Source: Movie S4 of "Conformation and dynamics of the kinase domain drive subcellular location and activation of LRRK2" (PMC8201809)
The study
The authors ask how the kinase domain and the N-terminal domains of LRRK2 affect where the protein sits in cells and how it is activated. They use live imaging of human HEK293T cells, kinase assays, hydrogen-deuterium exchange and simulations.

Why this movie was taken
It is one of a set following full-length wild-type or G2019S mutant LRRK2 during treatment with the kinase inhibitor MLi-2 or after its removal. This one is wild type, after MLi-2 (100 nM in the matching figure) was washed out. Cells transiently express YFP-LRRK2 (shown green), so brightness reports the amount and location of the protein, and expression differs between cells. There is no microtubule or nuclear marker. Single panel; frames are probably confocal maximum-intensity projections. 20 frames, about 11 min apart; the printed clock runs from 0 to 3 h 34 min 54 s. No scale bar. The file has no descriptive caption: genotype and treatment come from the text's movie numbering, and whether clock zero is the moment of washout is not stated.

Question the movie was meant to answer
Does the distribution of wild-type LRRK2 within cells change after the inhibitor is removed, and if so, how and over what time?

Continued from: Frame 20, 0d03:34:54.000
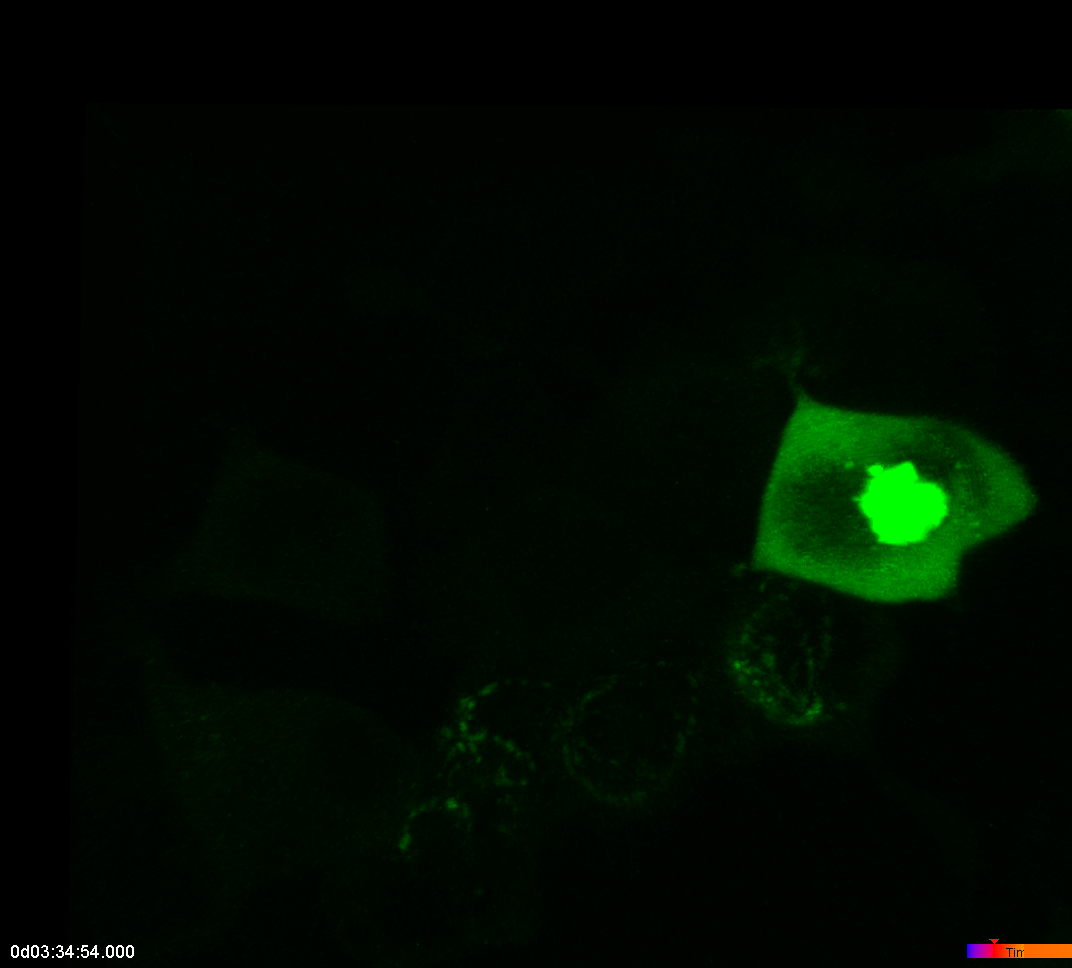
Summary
LRRK2 combines a kinase, a GTPase and scaffolding repeats. In other studies MLi-2 holds the kinase closed and favours assembly along microtubules (PMC12578439, PMC9758056). At clock zero, wild-type YFP-LRRK2 lies in beaded filaments in four neighbouring cells, probably around or beside their nuclei, and in thin strands in two faint cells. One bright cell holds diffuse protein plus clumps. The filaments lose signal gradually: about a quarter by 0:34, half by 1:30 and two thirds by the end. The two strands fade from the start, by at least half at 1:07 and about 80 to 95% at 2:04. No cytosolic gain is visible. The surviving filaments rearrange: in the cell beneath the bright one, arcs become angled strands by 1:07, a straight cable by 1:42, a splayed band by 2:38 and a cup at the end. Bending or sliding microtubules probably carry LRRK2. The bright cell's scattered clumps gather into one compact, rounded mass.

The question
Yes, in part. LRRK2 leaves the filaments slowly and incompletely, with roughly a third of filament signal left at 3:34:54 (compare 0:00, 1:30 and the last frame). Bleaching is unlikely to explain it all: filament signal falls by about two thirds and strand signal by about 90% or more, against up to about 40% for diffuse signal in faint cells and about 10% in the bright cell's cytoplasm. The remaining filaments stay sharp, which argues against a general focus loss. The lack of cytosolic rise does not exclude release. In two companion recordings filaments form while cytosolic signal drops only slightly, and in another that starts with filaments, they fade by over 80% in about three hours without a cytosolic gain. That companion loses half its filament signal in under an hour, faster than here, but its genotype is not stated in the file. Clock zero may not be washout, and no continued-drug comparison is available, so dependence on MLi-2 removal is likely rather than proven.

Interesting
First, the thin strands in two faint cells disappear almost completely while denser filaments persist. Neighbouring LRRK2 molecules may stabilise each other, so sparse coatings detach first. Confidence is low to moderate, as only two strands were lost and expression also differs. FRAP on sparse and dense filaments, with a tubulin marker and a continued-drug control, would test this.

Second, the brightest cell shows a clump but no obvious filament network. Excess LRRK2 may aggregate rather than coat microtubules, although bright diffuse signal could hide filaments. Its clumps compact from 0:00 to 1:07, and a satellite reaches the mass by 3:12 and merges by 3:24, suggesting active gathering. Confidence is moderate for gathering, low for mechanism. Expression titration, centrosome and vimentin markers, and dynein inhibition would test it.

Third, filaments form a ring in the rounded cell with cytoplasm outside it; the ring becomes oval at 2:04 and nearly circular again by 2:38. LRRK2 probably coats a perinuclear microtubule cage that deforms reversibly. Confidence is moderate for the position, low for the cage; tubulin and nuclear labels with z-stacks would resolve it.

